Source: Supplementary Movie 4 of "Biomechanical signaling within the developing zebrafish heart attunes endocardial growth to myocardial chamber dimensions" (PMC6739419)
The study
The authors ask how growth of the endocardium, the inner lining of the heart, is coordinated with that of the surrounding myocardium. They compare wild-type embryos with embryos whose atrial myocardium is enlarged, and use UV-laser cuts to probe mechanical forces at endocardial cell junctions.

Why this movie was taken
It is the wild-type control for the laser cuts (label "WT control"). A living 40 hpf embryo is anaesthetised with tricaine to pause the heartbeat. It carries Tg(act2:myl12.1-EGFP), which labels non-muscle myosin II; signal appears dark on a pale background. One short junction of an atrial endocardial cell near the inflow tract, perpendicular to blood flow, is cut (about 4 µm, 25 pulses at 1000 Hz). Single optical sections, one panel. The paper gives 0.2 s intervals over 15.6 s, but the file has more frames than that, so playback timing is uncertain. Printed labels mark endocardium (green) and myocardium (red); yellow arrows are author annotations. No clock or scale bar is visible.

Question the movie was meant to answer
How does the labelled myosin at an endocardial junction behave after a laser cut in a wild-type heart?

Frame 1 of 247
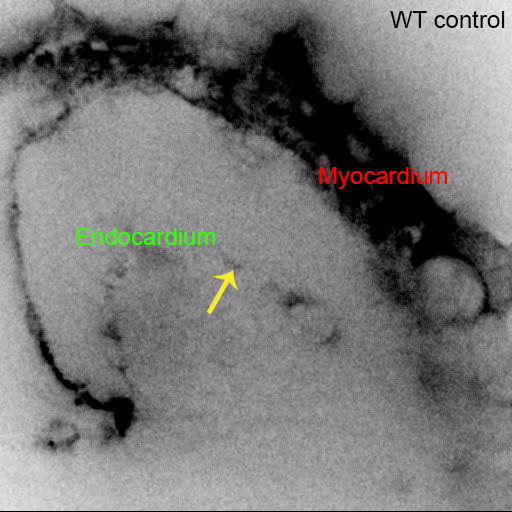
The atrium at 40 hpf is two nested epithelia, a contractile myocardium outside and a thin endocardium lining the blood space, separated by extracellular cardiac jelly. Endocardial cells are flattened and joined edge to edge by cadherin-based junctions. In other epithelia and endothelia, non-muscle myosin II pulls on actin beside such junctions, and neighbouring cells and the underlying matrix balance that pull. As the chamber grows, the lining must expand with the muscle, so stretch from the myocardium could plausibly reach endocardial junctions as tension. Cutting one junction tests this: if it carries tension, its freed ends should spring apart, at a speed set by tension relative to friction and viscosity. Myosin might then also gather at the wound as a repair response.

Here tricaine has paused the beat, so pulsatile stretch should be largely absent, leaving resting tension. Myl12.1-EGFP is very dense in the band labelled myocardium, but in the endocardial region it appears only as weak, discontinuous streaks and a few stronger foci, probably junction segments or vertices grazed by this thin optical section. At the arrow, the presumed target, there is only a faint short streak, with no visible gap or myosin accumulation. The tissue looks uncut, though one frame cannot reveal its tension.

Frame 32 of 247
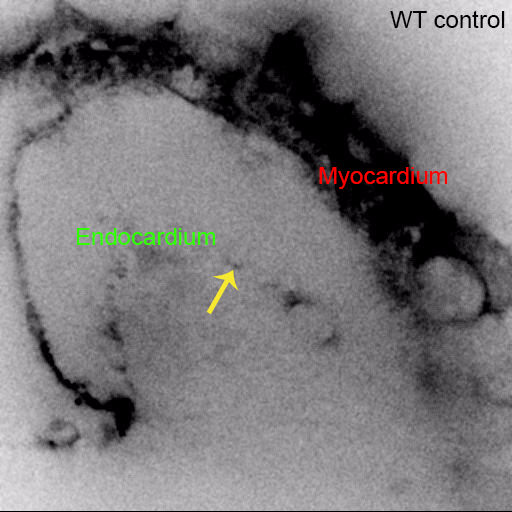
The endocardium holds steady over this interval. The faint myosin streak at the arrow stays in place, and the stronger endocardial foci on either side neither separate nor move closer together. The myocardial wall also keeps its outline, which fits a heart stopped by tricaine: no contraction is stretching the lining, so any later displacement near the arrow would be easier to attribute to the cut.

No recoil or myosin build-up is visible, so the junction either has not been cut yet or was cut without a detectable response; the frames do not mark the laser pulse. A still junction is not necessarily a slack one, because a contractile junction can stay still while its neighbours and the matrix balance its pull. The slight sharpening of some foci is close to the frame-to-frame noise and could be a small focus shift, so it is not evidence of myosin recruitment.

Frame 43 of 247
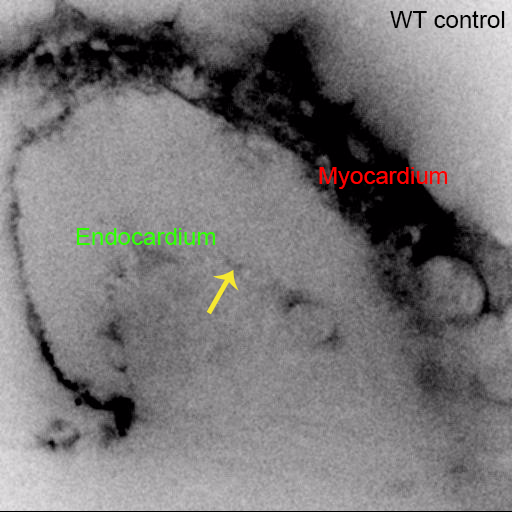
The endocardium remains at mechanical rest, with no sign of junctional recoil. The two stronger myosin foci on the myocardial side of the arrow keep their spacing, as do those on the opposite side, so no pull has been released that is large enough to move neighbouring junctions. The streak at the arrow looks a little fainter by the end, but it flickers this much between neighbouring frames, so this does not show a cut or myosin loss.

The myocardial wall also holds its shape, consistent with continued cardiac arrest. If the sampling is sub-second, this stability is unsurprising: in other epithelia, junctional myosin usually reorganises over tens of seconds, whereas recoil of a tense junction begins almost at once after cutting. Whether the laser has fired still cannot be told from these frames.

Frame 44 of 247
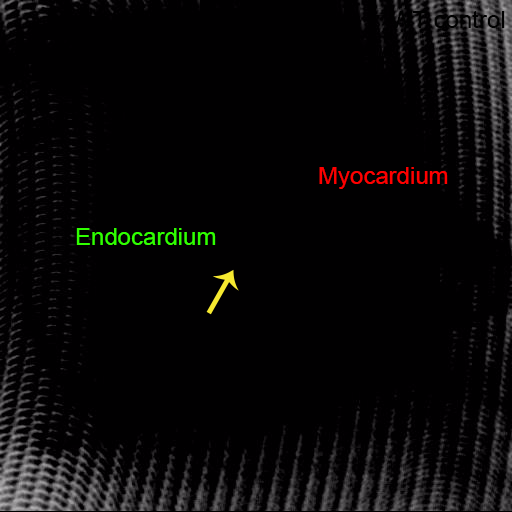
The endocardial junction is probably being cut now. The field goes almost uniformly dark within one frame, and because high signal is shown dark here, this fits laser light flooding the detector. Myosin could not accumulate across the heart and the space around it that quickly, so this is not a biological signal. At 25 pulses and 1000 Hz, the exposure would last about 25 ms, short enough to fit within one frame.

Such pulses are known to disrupt material locally, so the actomyosin and adhesions at the arrow are probably being severed, but neither the junction nor its neighbours can be seen. If the junction carried tension, its ends would start to separate almost immediately, and some of the fastest recoil may be hidden here.

This makes the earlier uncertainty easier to settle: the preceding stable frames were most likely the uncut baseline, so their lack of recoil says nothing about tension.

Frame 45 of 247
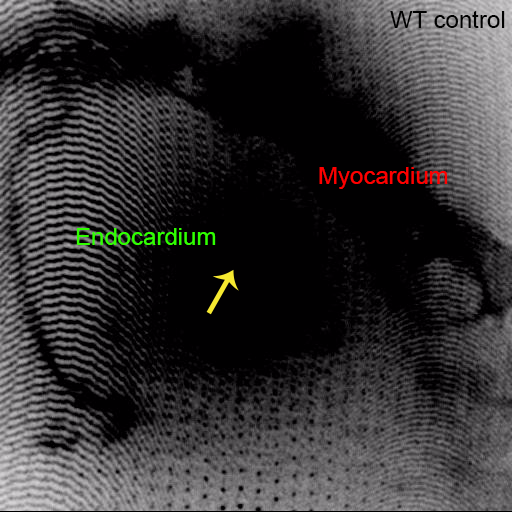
The endocardium is probably still under the laser, or only just released from it, so the junction's first mechanical response remains hidden. Laser light still seems to swamp the detector, now most heavily around the arrow. That supports the arrow as the cut site, but the dark patch there cannot be read as myosin recruitment: it is far wider than one junction and appeared too fast for myosin to assemble. Neither the cut ends nor the neighbouring foci can be followed.

The myocardial band is recognisable again as a continuous wall, with no gross tearing or collapse, as expected if damage is confined to the endocardial target. Small displacements could still be missed.

The earlier suggestion that the exposure fits within one frame needs loosening, since the light spans two. A 25 ms pulse train could straddle two successive exposures. If the junction was tense, its ends are probably already separating, so the first clear frame may underestimate the initial recoil speed.

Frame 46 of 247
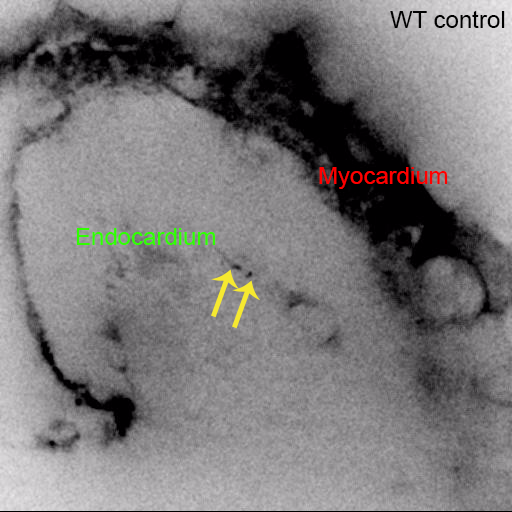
The endocardial junction has been cut and is already recoiling: where one faint myosin streak lay before the pulse, two small dense foci now flank a narrow gap, each marked by an arrow as a presumed cut end. A thin strand still runs away from one focus along the old junction line, which supports this reading.

The gap itself could be material the laser destroyed or bleached, but the neighbours argue that tension was released. The myosin cluster on the myocardial side, steady before the pulse, now stands farther from the wound by nearly a tenth of the new gap, and the patch beyond it has moved about half as far in the same direction. The myocardial wall shows no such step. A pull that fades with distance from the cut is expected when connected cells relax away from a severed, tense junction. The foci on the opposite side do not visibly shift.

The cut ends are denser than the earlier streak. If sampling is sub-second, that is too fast for typical wound recruitment of myosin, so they are more probably actomyosin compacted as the ends retracted, or laser-altered, fluorescent debris.

The myocardial wall is intact, so damage looks confined to the target junction.

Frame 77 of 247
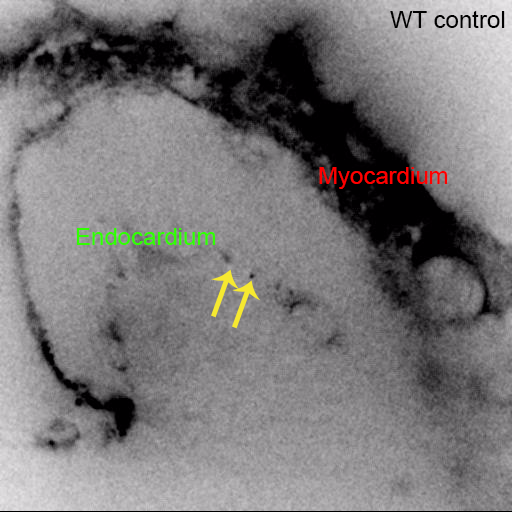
The cut endocardial junction is recoiling, which indicates that it carried resting tension even with the heartbeat stopped. The gap between the two myosin-marked ends nearly doubles in two phases: a fast separation largely spent within about 15 frames, then a slow, steady widening. This is the expected pattern when stored tension is released against viscous drag from the cytoplasm, neighbouring cells and matrix. Destroyed or bleached material alone would not explain the continued separation.

The recoil is lopsided. The end farther from the labelled myocardium retreats along the old junction line and does most of the moving, while the other shifts only slightly, probably because it is better anchored, though it could be immobile laser debris. The stronger neighbouring focus, after its small jump at the cut, and the myocardial wall now nearly hold their places, so whole-tissue drift is unlikely.

The retreating end rounds up from a short streak into a spot without losing brightness, as recoiling actomyosin might when it compacts. The other end stays a compact point and strengthens slightly, by something like a sixth. That is too small, and too confined to one point, to count as a repair response.

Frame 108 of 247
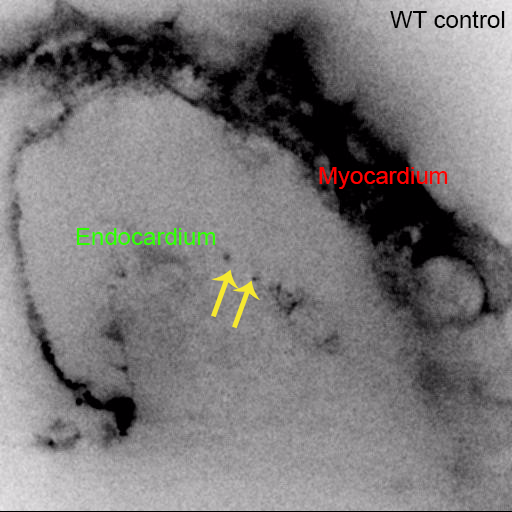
The fast recoil of the cut endocardial junction is over and only slow widening remains. The gap between its myosin-marked ends, which nearly doubled before, now widens only by something like a sixth, as expected if most of the quickly releasable tension has been spent and the remainder relaxes against viscous and elastic resistance.

The asymmetry has shifted. The far end has nearly stopped, while the end nearer the labelled myocardium now creeps toward the neighbouring myosin cluster, which itself shows no matching displacement. This makes the earlier suggestion of immobile debris less likely, and probably reflects slow yielding of that end's attachments.

The creeping end falls back to about its strength just after the cut, while the far end looks rounder and more compact than before. Neither becomes a growing myosin cable or ring. The neighbouring cluster does change: it breaks up into a branched, granular network, and its myosin signal rises by roughly a third. The foci on the opposite side and the patch beyond the cluster also begin to draw slightly toward each other. Local myosin condensation as neighbours contract or take up load would fit. The inner myocardial texture strengthens too, though by less, so movement of the tissue through the optical section is also possible.

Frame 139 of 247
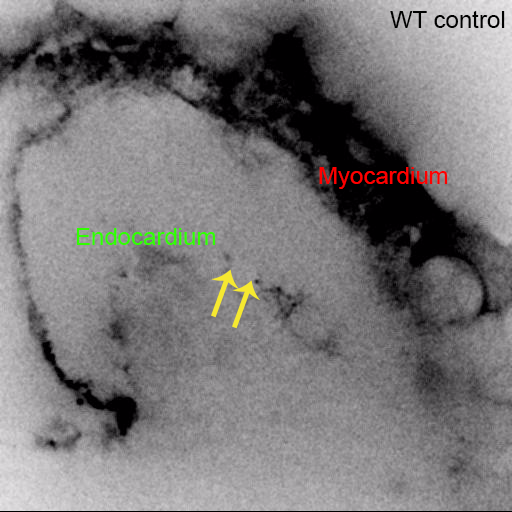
The cut endocardial junction keeps opening slowly rather than settling. The gap between its ends widens by about another tenth, nearly all through continued creep of the end nearer the labelled myocardium, which moves about as far as it did over the previous interval; the far end stays put. The neighbouring cluster shifts less than half as much, and in a different direction, so simple tissue drift does not account for the creep. Slow yielding of that end's attachments, or a pull from the cells beyond it, could. The ends do not close back together, so the junction has not resealed.

Myosin still does not build up at the wound's ends. The far end, compact and round earlier, loses about a third of its contrast, while the near end keeps its strength; dispersal, bleaching or a change of focus at the far end could explain that.

Away from the cut, the cluster becomes stronger and more net-like, and the lining around the wound draws together: foci on the far side move toward the cut while the patch beyond the cluster moves toward them. Opposed movements like these are not a shift of the whole embryo. They fit a contracting or partly collapsing lining. Texture along the inner myocardial edge also becomes clearer, so tissue is probably moving through the optical section as well.

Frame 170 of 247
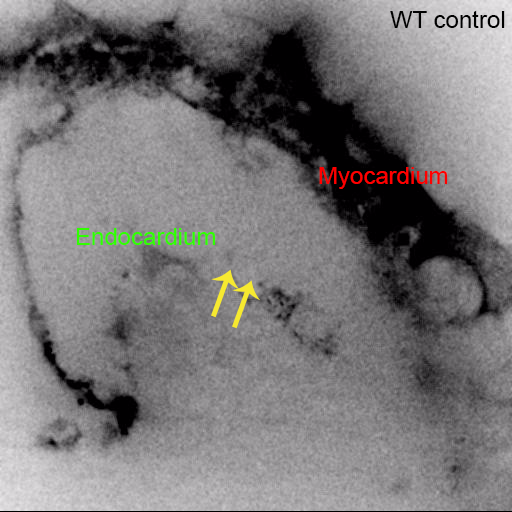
The cut endocardial junction stays open and is still yielding slowly on one side. The end nearer the labelled myocardium creeps about as far as in the previous interval, again well beyond the movement of the neighbouring cluster. The far end barely moves but fades steadily until it is almost lost, so the gap, perhaps another tenth wider, can no longer be measured reliably. Its myosin may be dispersing or bleaching, or leaving the optical section. Resealing has not begun.

Away from the cut, the lining on both sides draws inward: the far-side foci move toward the wound while the patch beyond the cluster moves the opposite way, and the thin wall facing the myocardial band follows a little. The thick myocardium scarcely moves, so this is deformation of the lining, not drift. Over the same interval the cluster becomes denser and more granular, the patch beyond it strengthens, and a curved endocardial edge emerges on the opposite side.

Active contraction would condense myosin and pull the lining in. In frog embryonic epithelia, lysate from wounded cells sets off contraction within 10-20 s (PMC12516192). Partial emptying of the arrested chamber could also draw the lining in, tilting new parts of it through the focal plane. The frames do not separate these. At the cut ends themselves there is no enrichment.

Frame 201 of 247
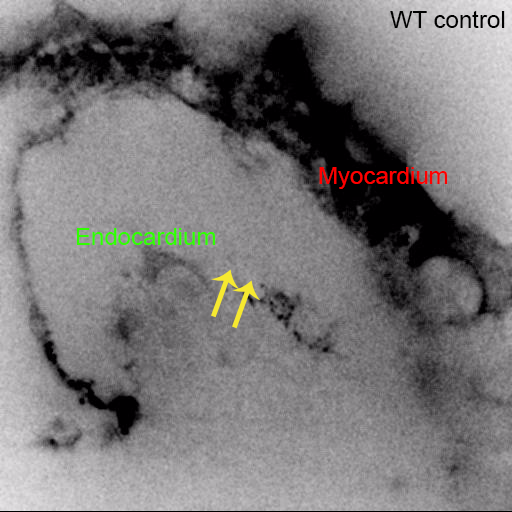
The endocardial lining keeps drawing in around a cut that has not visibly resealed. The end nearer the labelled myocardium creeps a little farther as it fades, more slowly than before, while its neighbouring myosin cluster nearly holds its position. The far end can scarcely be picked out, so the gap itself can no longer be measured well.

The far-side foci again move toward the wound, and the patch beyond the cluster moves the opposite way, so the span of lining that contains the cut goes on shortening. The curved endocardial edge on the far side strengthens and can be traced farther toward the cut, arching over a paler, rounded area that may be a cell body or nucleus excluding the myosin label. On the other side, the cluster and the strand beyond it resolve into sharper, denser granules, and a short streak emerges beside the near arrow, inward of the fading cut end.

Myosin could be condensing as the lining contracts or takes up load. Strands along the inner myocardial edge sharpen too, so movement through the focal plane contributes and may explain much of the change. No myosin ring encircles the visible part of the gap, but the arrows cover some of it, so a thin strand across the wound could be hidden.

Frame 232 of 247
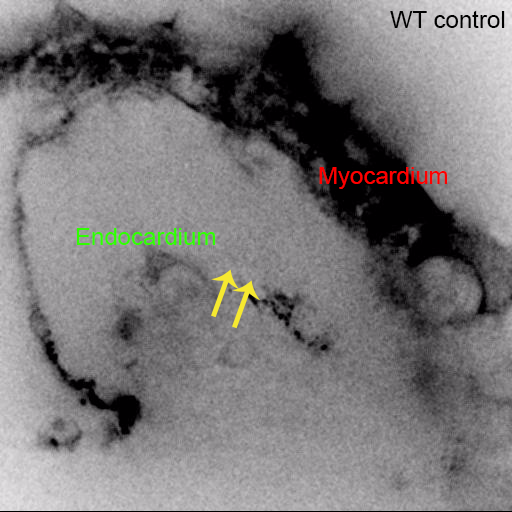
The cut endocardial lining continues to draw in slowly while its myosin pattern becomes denser. The myosin cluster on the myocardial side of the wound holds its position, so no further recoil or return toward the cut is measurable there, but the far-side foci and the patch beyond the cluster still edge toward each other.

Between that cluster and the near arrow, scattered myosin spots now read as a denser, nearly continuous streak, and the strand beyond the cluster is stronger too, so the two form one beaded line. The streak beside the arrow lies inward of where the near cut end was last seen, so it is probably another edge of the lining rather than that end itself. Myosin could be condensing along this line as the tissue contracts or carries redistributed load, or a local wound response could be starting.

The arched edge on the far side, a faint rounded outline below the wound and strands along the inner myocardial edge also become clearer, so movement through the optical section contributes as well. Those changes are smaller than the gain beside the arrow, and neither explanation can be excluded. No myosin ring or thick cable around the wound is evident.

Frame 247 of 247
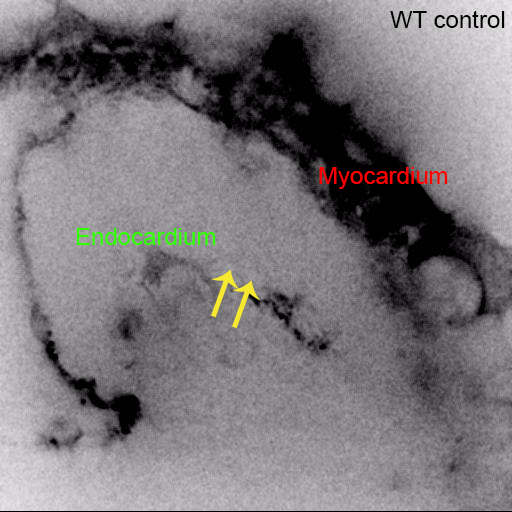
The cut endocardial lining ends the movie still open as far as it can be seen: the myosin cluster and strand on the myocardial side keep nearly the same positions, so neither renewed recoil nor closure is detectable there, and the far end remains untraceable. The beaded myosin line on the near side is slightly stronger still, while the rounded outline below the wound and the inner myocardial edge no longer gain. That leaves some room for real myosin condensation beside the wound, although the last step is small.

Overall, this wild-type junction opened quickly, crept wider for as long as both ends could be followed, and pulled its near-side neighbours away at the moment of the cut, as expected if it carried resting tension while the heart was stopped. Myosin did not gather at the two cut ends, but it did become denser in the lining next to them as that lining drew inward. Contraction set off by the wound and movement through the focal plane could each contribute.

The recording may last about 15 s or, at the stated frame interval, nearly 50 s; neither excludes later repair, which in other epithelia often takes minutes. One cut cannot show whether this tension comes from myocardial stretch; that needs comparison with enlarged atria.

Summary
The atrial endocardium is a thin, junction-linked lining inside the contractile myocardium. Actomyosin pull, neighbouring cells and matrix should balance across each junction until a cut breaks that balance. With the beat paused, the target junction showed only a faint myosin streak and stayed still through frame 43. Laser light swamped the detector at frames 44-45 (about 2.8 s if the file spans 15.6 s, or 8.7 s at the stated 0.2 s per frame; all but one frame are distinct, so the file is not simply padded). By frame 46 two myosin foci flanked a gap, and the myosin cluster next to the cut had jumped slightly away from it. The gap nearly doubled by frame 77 (about 2 or 6 s after the cut on those two timings), mostly within the first 15 frames. It then crept wider, by about a sixth to frame 108 and about a tenth more to frame 139, and had not clearly stopped when the far end faded. Fast separation followed by slow creep is expected when stored tension is released against viscous and elastic resistance.

From about frame 77 the lining on both sides drew toward the wound, and the myosin cluster on the myocardial side grew into a dense, beaded line reaching toward the cut. The arrows stay fixed and hide part of the wound, so reclosure cannot be judged.

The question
The movie answers partly. Junctional myosin, weak beforehand (frames 1-43), splits into two foci at frame 46 that move apart quickly, then slowly (frames 46-139), and the near-side neighbours recoil too, so this wild-type junction probably carried resting tension of unknown size. The cut ends do not progressively gain myosin: the far one keeps its strength to about frame 108, then fades until scarcely traceable by frame 201. The neighbouring cluster does gain signal, from about frame 77 to the end, and a streak beside the near arrow appears by frame 201 but lies off the position of the near cut end. Recruitment and tissue moving through focus cannot be separated here. Initial recoil speed is obscured by the laser and uncertain timing. One cut cannot reveal the tension's source or how it compares with enlarged atria.

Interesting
First, the cut ends recoil unequally: the far end moves first, and the near end later creeps steadily, faster than the cluster beside it. Anchorage may differ along the junction, through neighbouring cells or matrix. Confidence is moderate for the motion and low for its cause, since one focus could be debris. Repeat cuts with a membrane or cadherin marker and clear timestamps would test it.

Second, a beaded myosin line builds up on the near side and by frame 247 roughly aligns with the arched edge across the wound. Its cluster did not strengthen during the 43 frames before the cut. A dense myosin patch also grows beside the cut in the paper's Wnt8a movie, but not in its cadherin-5 morphant movie, though these are single embryos. It could be actomyosin condensation, or another part of the lining entering focus. Confidence is low. Fast z-stacks with mock cuts, with and without myosin inhibition, would separate these.

Third, the span of lining containing the cut shortens by roughly a tenth between frames 77 and 247, as foci on opposite sides move toward each other, while the thick myocardium barely moves and the thin opposite wall follows only partly. This cannot be simple drift. The wound may have set off contraction, as lysate from wounded cells does within 10-20 s in frog epithelia (PMC12516192), or the arrested chamber may be deflating. Confidence is high for the shift and low for its cause. Tracking the lining in uncut, arrested hearts would test it.

